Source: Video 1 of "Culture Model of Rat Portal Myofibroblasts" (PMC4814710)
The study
The authors isolate bile duct segments from the livers of normal Sprague Dawley rats by enzymatic perfusion, mincing, further digestion and sequential filtration, plate them as small cell clusters, and characterise the primary culture over several days.

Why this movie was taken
It follows the untreated primary culture live after plating, in complete DMEM with 10% fetal bovine serum, at 37°C and 5% CO2 in an ibiTreat slide. Single panel, phase contrast (grey) merged with the 488 nm channel (green). Green is NucGreen Dead 488, a nuclear dye added to the medium to mark dead cells; cell types are not labelled. Olympus IX83 microscope, x20 magnification. The movie represents 76 h, assembled from images of the same culture taken from 0 to 36 h and from 52 to 76 h, so there is a 16 h gap and a jump is expected there. The frame interval is not stated and no clock is visible in the frames supplied. Scale bar 50 µm.

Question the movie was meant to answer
How do the morphology, arrangement and viability of the cells in these preparations change over time in culture?

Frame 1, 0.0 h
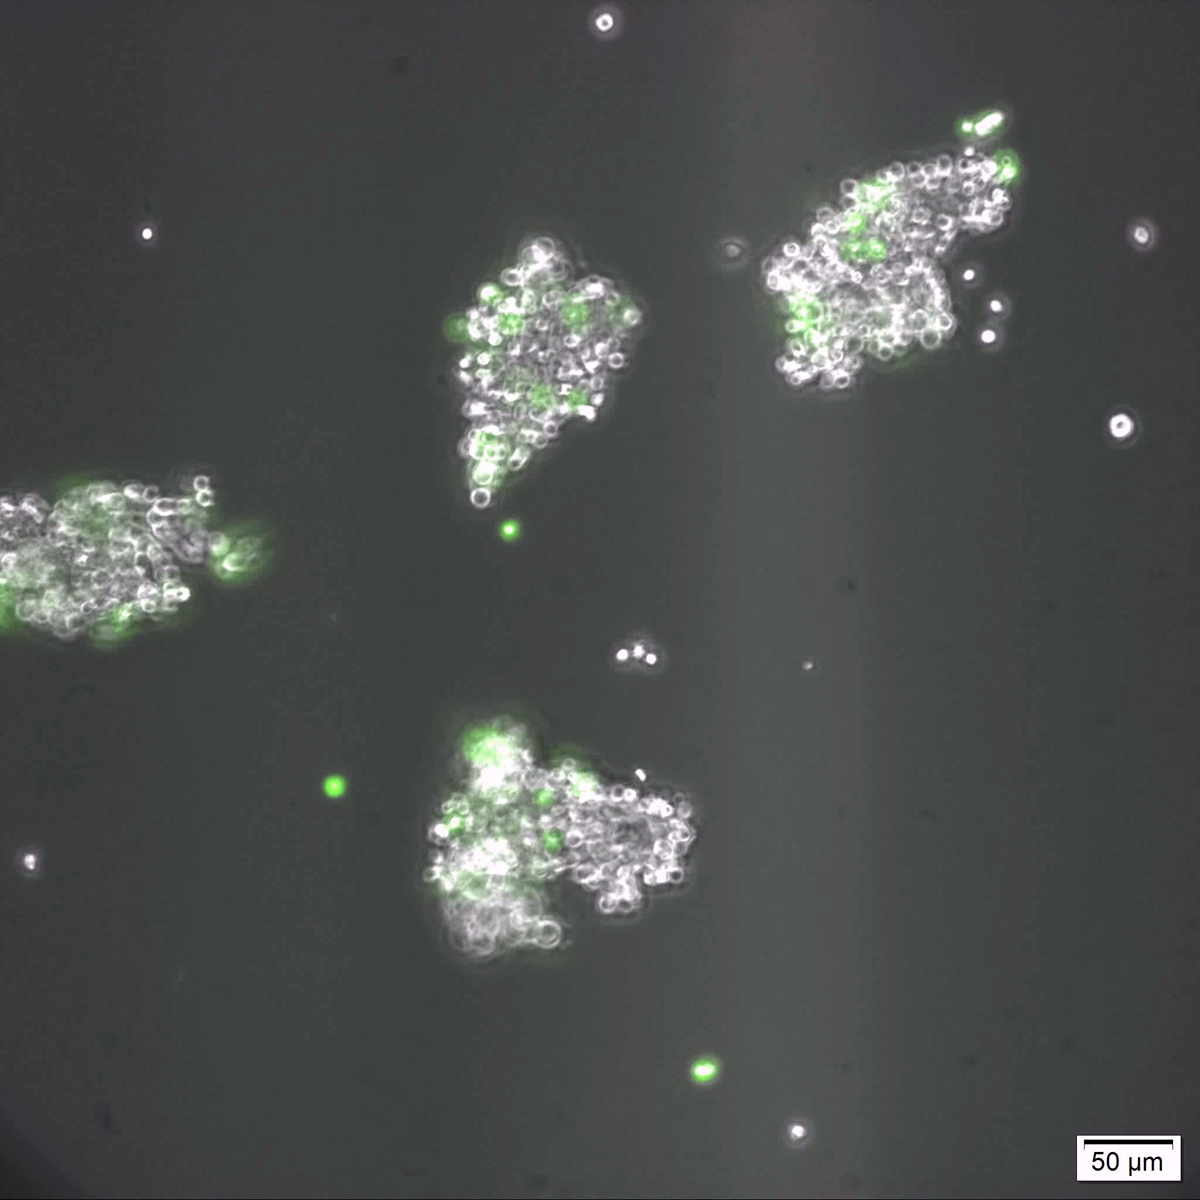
These clusters are pieces of rat intrahepatic bile duct, cut loose by enzymes and filtration. In the liver, cholangiocytes form a polarised epithelial tube, joined by tight and adherens junctions and resting on a basement membrane; they modify bile by moving ions, bicarbonate and water. Fibroblasts and other periductal cells surround the duct, and some probably came along, although nothing here labels cell type. The culture asks whether cells freed from that setting survive, attach, spread and rebuild an epithelium in serum-containing medium, or give way to other cells.

At plating, the cells still hold together in four compact clumps roughly 140–190 µm long (one is cut by the field edge), which suggests that digestion spared many cell–cell contacts. Individual cells are round, refractile and about 10 µm wide, closer to cholangiocytes than to the much larger hepatocytes. None has visibly flattened or extended a lamellipodium onto the bare substrate, so adhesion has barely begun. NucGreen enters only cells with leaky membranes: it marks scattered cells in every clump and a few loose ones, probably casualties of the isolation. Most visible cells exclude it, but the clumps are several cells deep and blur out of focus, so their interior viability is uncertain. No duct lumen can be made out.

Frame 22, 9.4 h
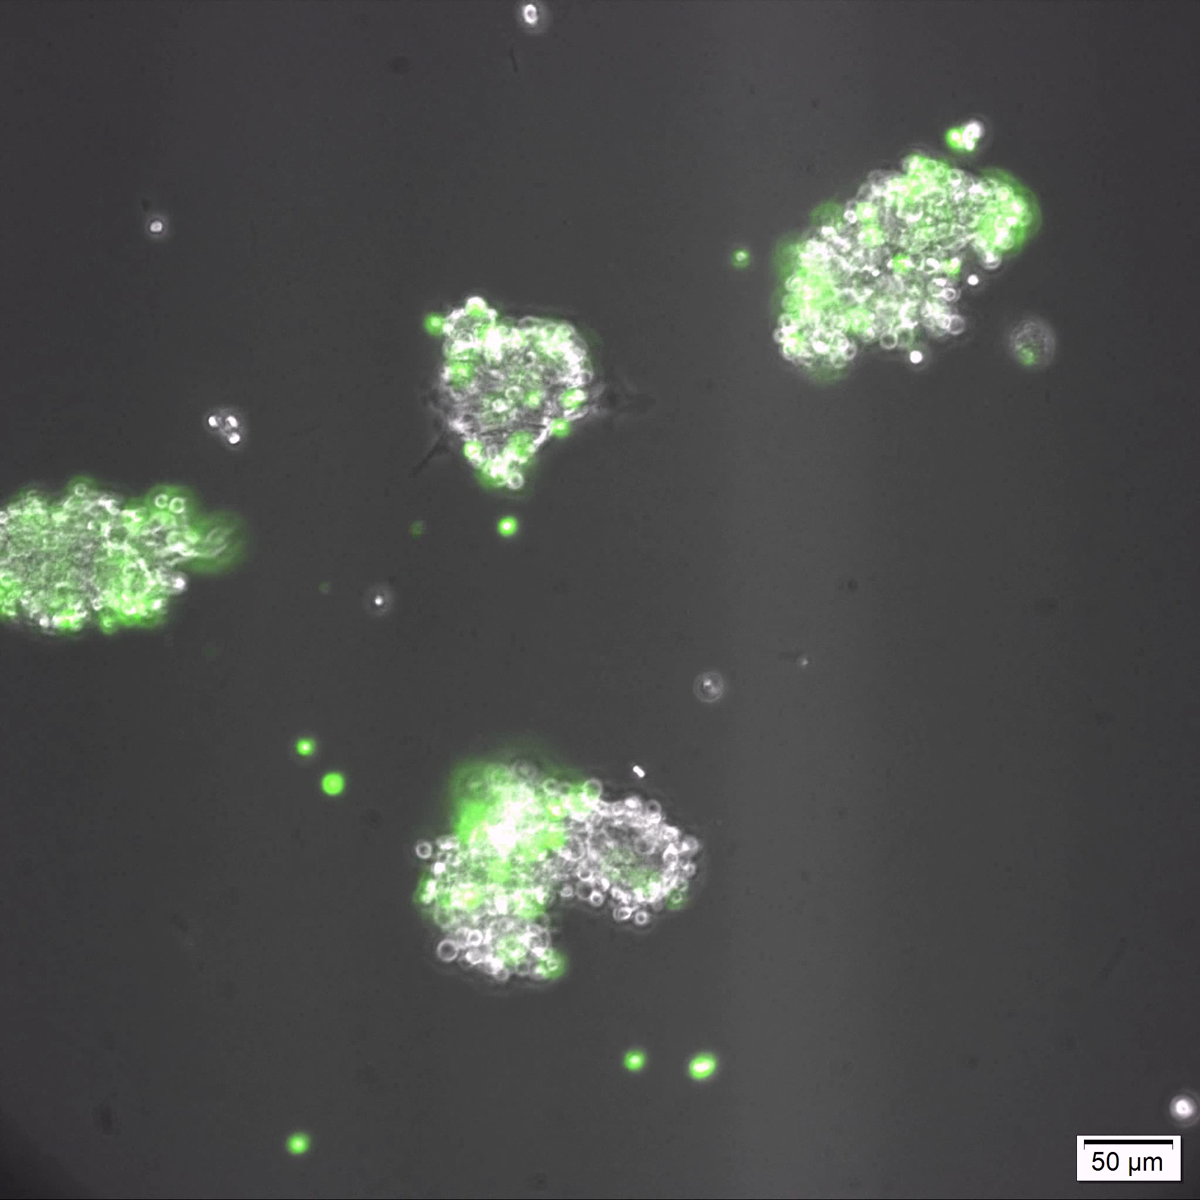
The clusters are diverging: many cells are dying, while one cluster is starting to attach. NucGreen increases gradually, mostly after about 4.5 h, in the left and upper-right clusters and in one lobe of the lower cluster; that cluster's other lobe still largely excludes it. Membranes are therefore failing hours after plating, probably from delayed isolation damage or anoikis, the apoptosis that follows loss of matrix contact. Slow dye penetration into the clumps could contribute, but newly marked cells also lie at exposed edges.

The central cluster draws in its tapered end over the first hours, shortening from about 150 to 105 µm without visibly shedding many cells. Actomyosin tension acting through remaining cell–cell junctions probably compacts it. By about 7 h its margin sends a thin, phase-dark protrusion onto the substrate, by 8 h another extends from the opposite side, and both lengthen by 9.4 h. These flat processes suggest integrin-based adhesion and actin-driven spreading by surviving cells, but whether they are cholangiocytes or periductal fibroblasts cannot be told.

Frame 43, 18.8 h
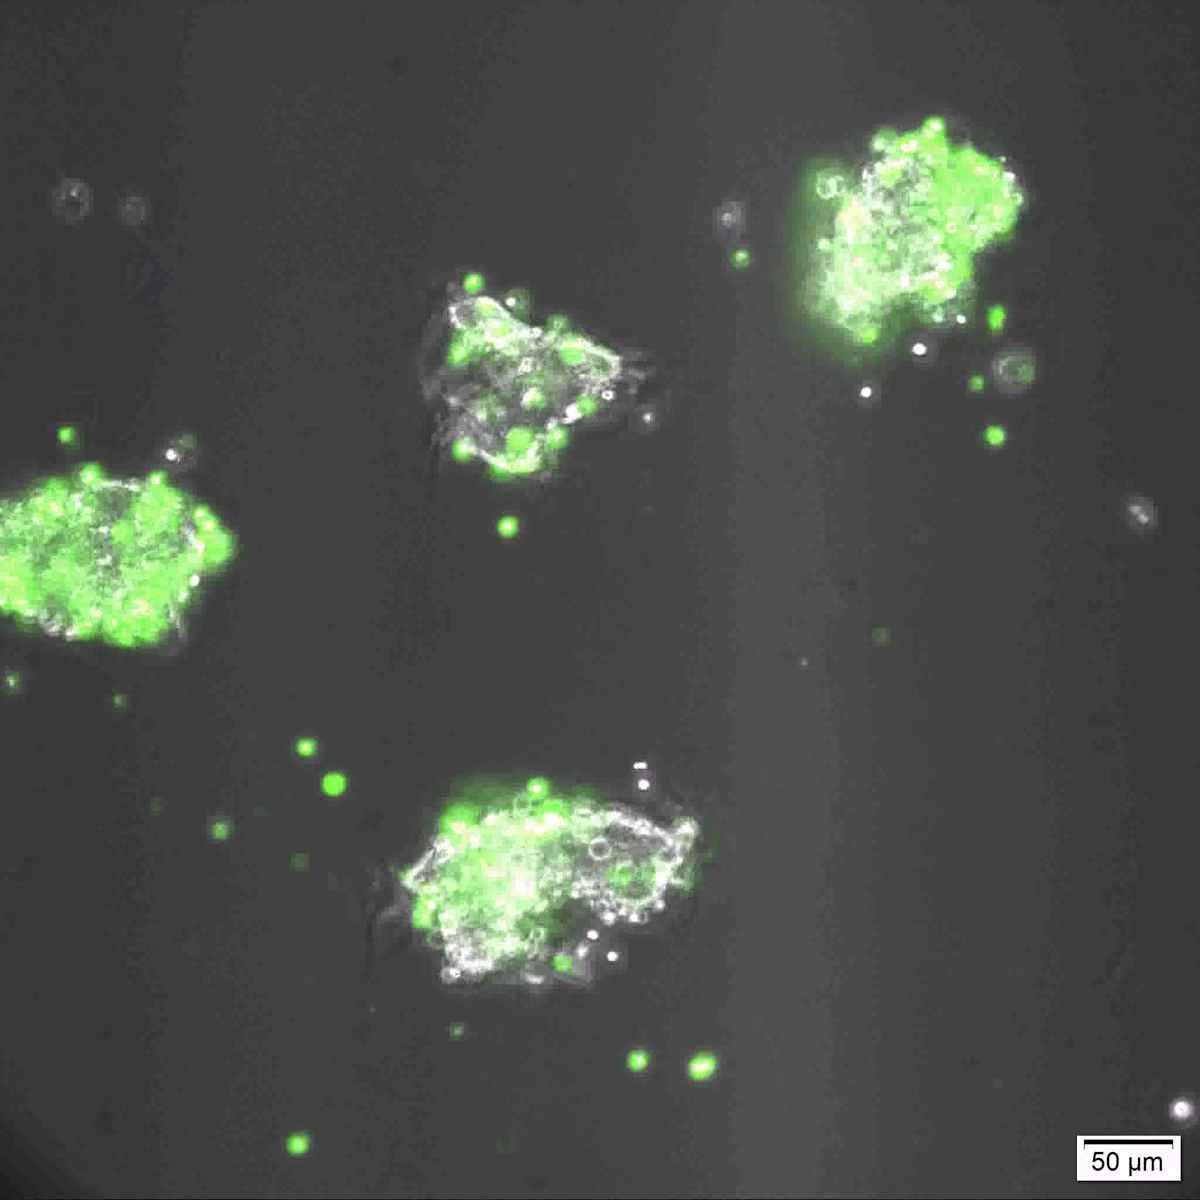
Attachment is spreading to a second cluster, so death and survival now coexist within the same fragments. The lower cluster sends thin processes from its left margin from about 14 h, and by 18.8 h the notch between its two lobes narrows as flat material fills it. Round cells along its less-labelled lobe give way to a smoother edge, as expected if surviving cells flatten and re-form junctions. The central cluster anchors at opposite sides and is drawn into a triangle, probably by actomyosin tension between adhesions. NucGreen there stays in discrete cells, many at the margin, perhaps dead cells being excluded from the living mass.

Cell death deepens in the left and upper-right clusters, yet the left one retracts its tail after 17 h and shows a thin process at its lower edge by 18.8 h, suggesting that living, contractile cells persist beneath the dead ones. The upper-right cluster shortens mainly between 10.7 and 14.3 h as one end leaves focus; tilting off the substrate could explain this as well as compaction, and it shows no clear spreading.

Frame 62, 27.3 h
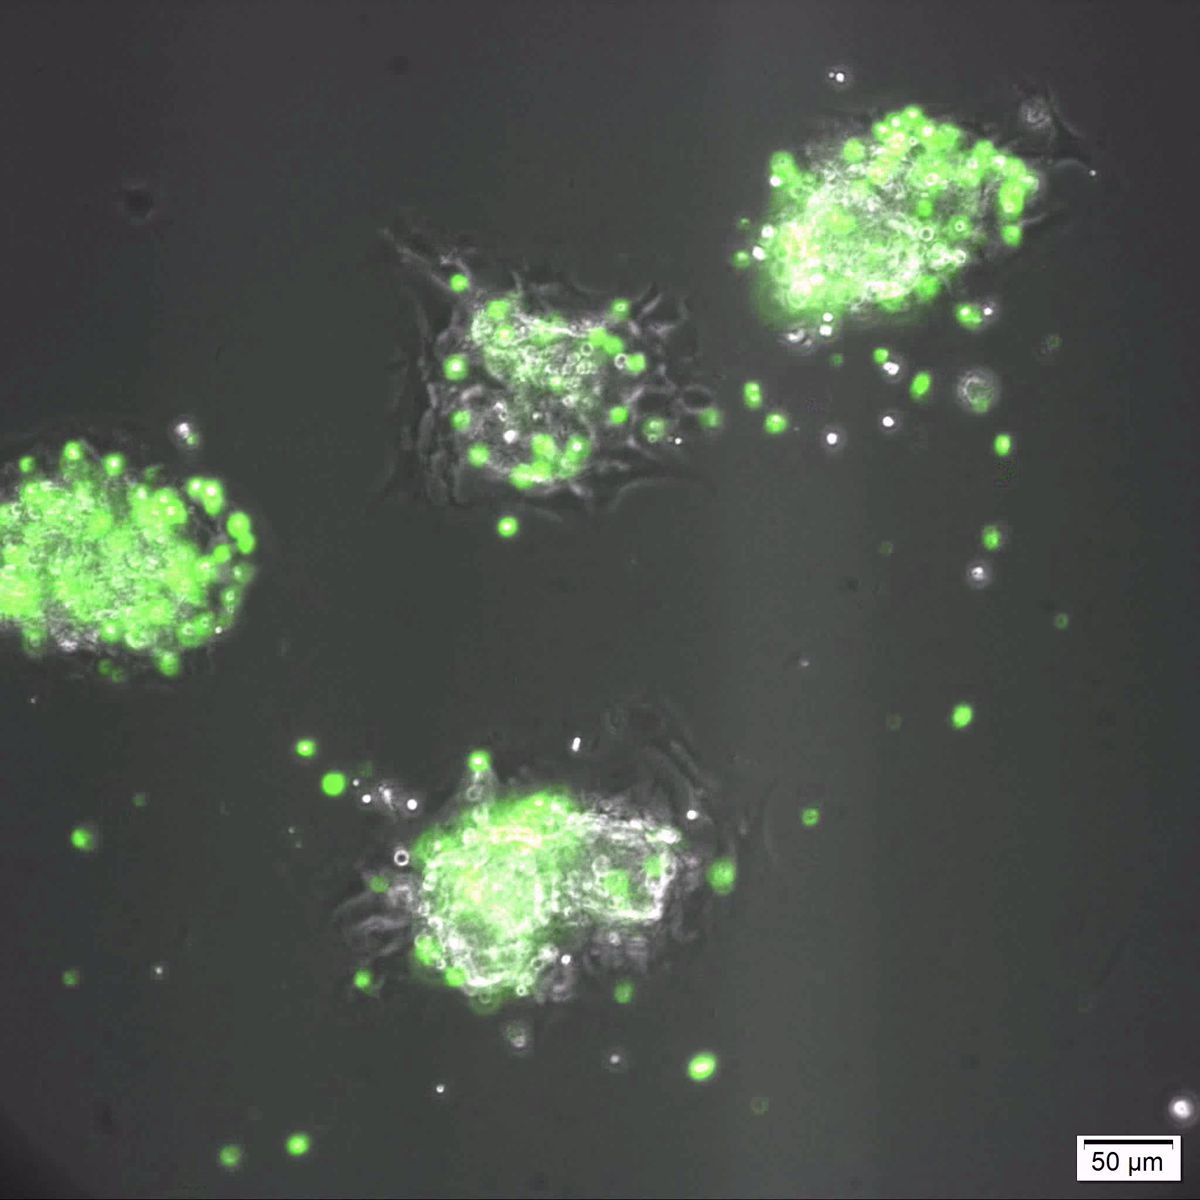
Attachment has turned into outgrowth, and survivors are emerging even from the clusters that looked most damaged. From about 20 h the central cluster extends overlapping, spindle-shaped and branched cells on several sides, widening its footprint from roughly 120 to 190 µm by 27.3 h. Integrin adhesions and actin-driven protrusion probably pull cells out of the mass; spreading and migration could explain this without division. NucGreen-marked cells there become more widely spaced rather than clearly more numerous, as if carried apart on living cells that exclude the dye. The lower cluster spreads similarly, mainly at its left and upper-right margins. From its lower edge one spindle cell stretches out, reaching about 100 µm with its thin process by 22.8 h, but it is gone by 23.7 h; it probably detached or recoiled, so not every adhesion holds.

The upper-right cluster puts out processes from about 22 h, while its blurred end sharpens and its body lengthens again, so its earlier shortening probably was partly tilting. Thin, flat material rims the left cluster from about 23 h, and dead cells separate along its edge, probably as living cells expand beneath them. The loose, spiky outgrowth is not a cobblestone epithelium: it could be periductal fibroblasts or migrating cholangiocytes.

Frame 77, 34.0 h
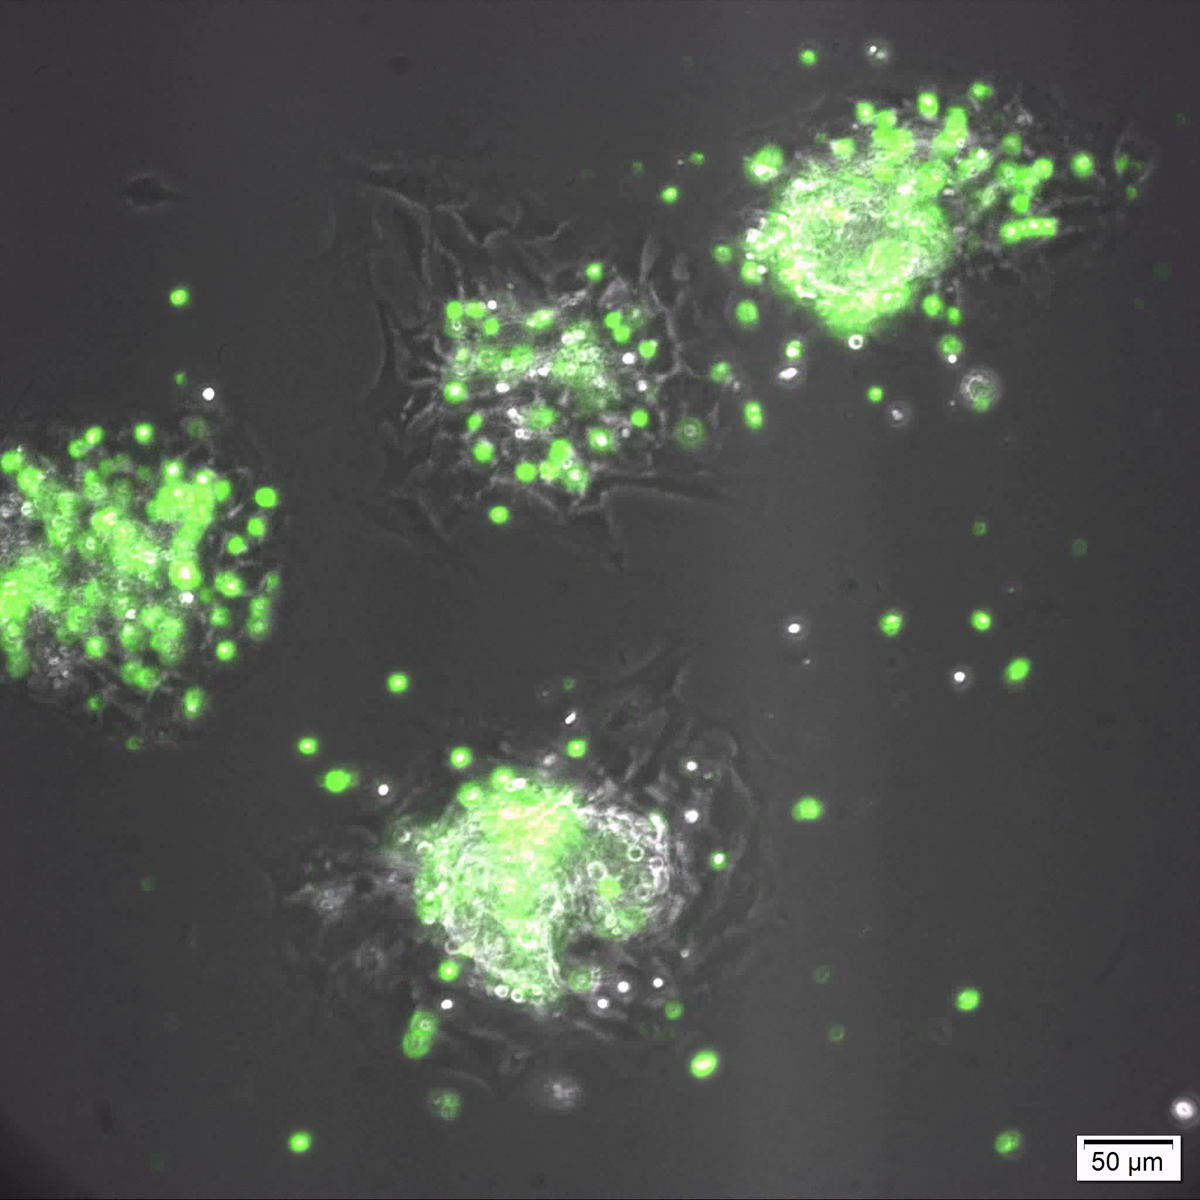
Surviving cells are now spreading out of all four clusters, and the mounds flatten as they go. The left cluster shows this best: the thin rim along its lower margin resolves by about 28.6 h into flat, dye-excluding cells that advance, while its packed NucGreen-marked cells separate, with living processes visible between them by 34 h. This supports dead cells riding on an expanding living layer, so the heavy label there had hidden many survivors rather than marking a wholly dead cluster.

The central cluster thins and widens to about 225 µm, probably through integrin-based traction and migration; no division can be followed. The upper-right cluster spreads mainly from one end, scattering its dead cells, while its other end stays compact. Flat cells now skirt most of the lower cluster, but a cleft reopens between its lobes, so the earlier narrowing was not lasting fusion; pull from the spreading cells may part them. The outgrowth remains spindly and loosely connected, its cell type unresolved.

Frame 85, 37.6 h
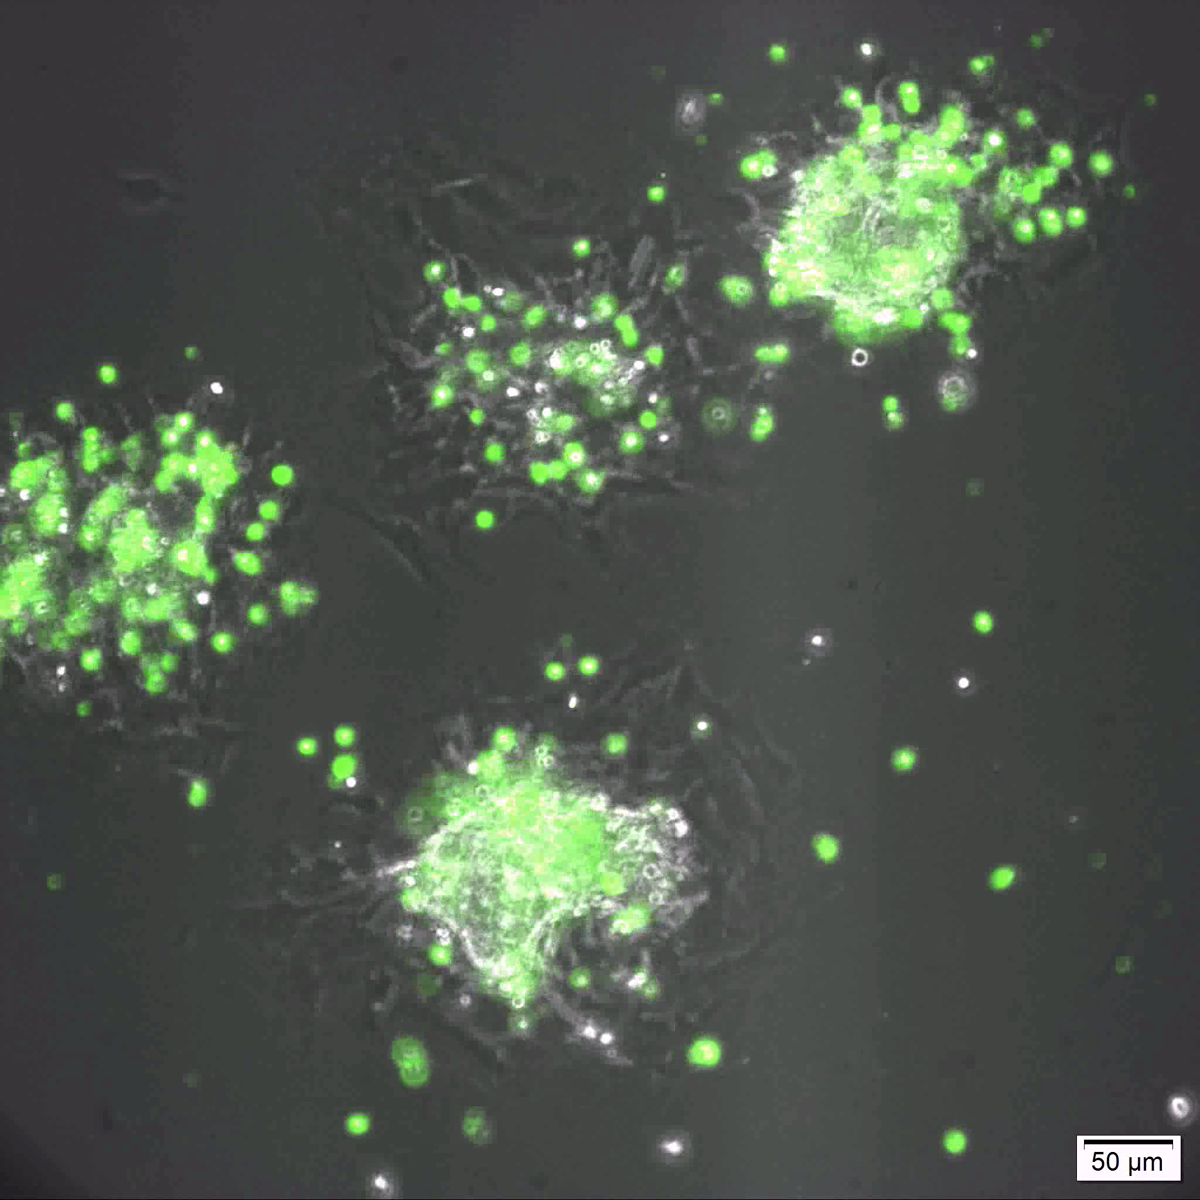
The living cells keep spreading and now seem to be pulling the remaining mounds apart. NucGreen-marked cells in the left cluster separate further, and the outer ones shift about 20 µm outward as thin, dye-excluding processes extend around and between them. The central cluster's dead cells also space out, while its living front advances little except for a slender process reaching toward the left cluster.

The lower cluster becomes angular, its cleft widening into an open bay, with taut-looking processes running out from its left and lower corners. This fits actomyosin tension transmitted from peripheral adhesions, although rearrangement inside the mound could contribute. The upper-right cluster keeps a compact, heavily labelled core, so adhesion is not dispersing every mound equally.

The outgrowths have not met or formed an epithelial sheet. Because no jump appears near 36 h, the recording gap probably lies later and the labelled times may not be exact.

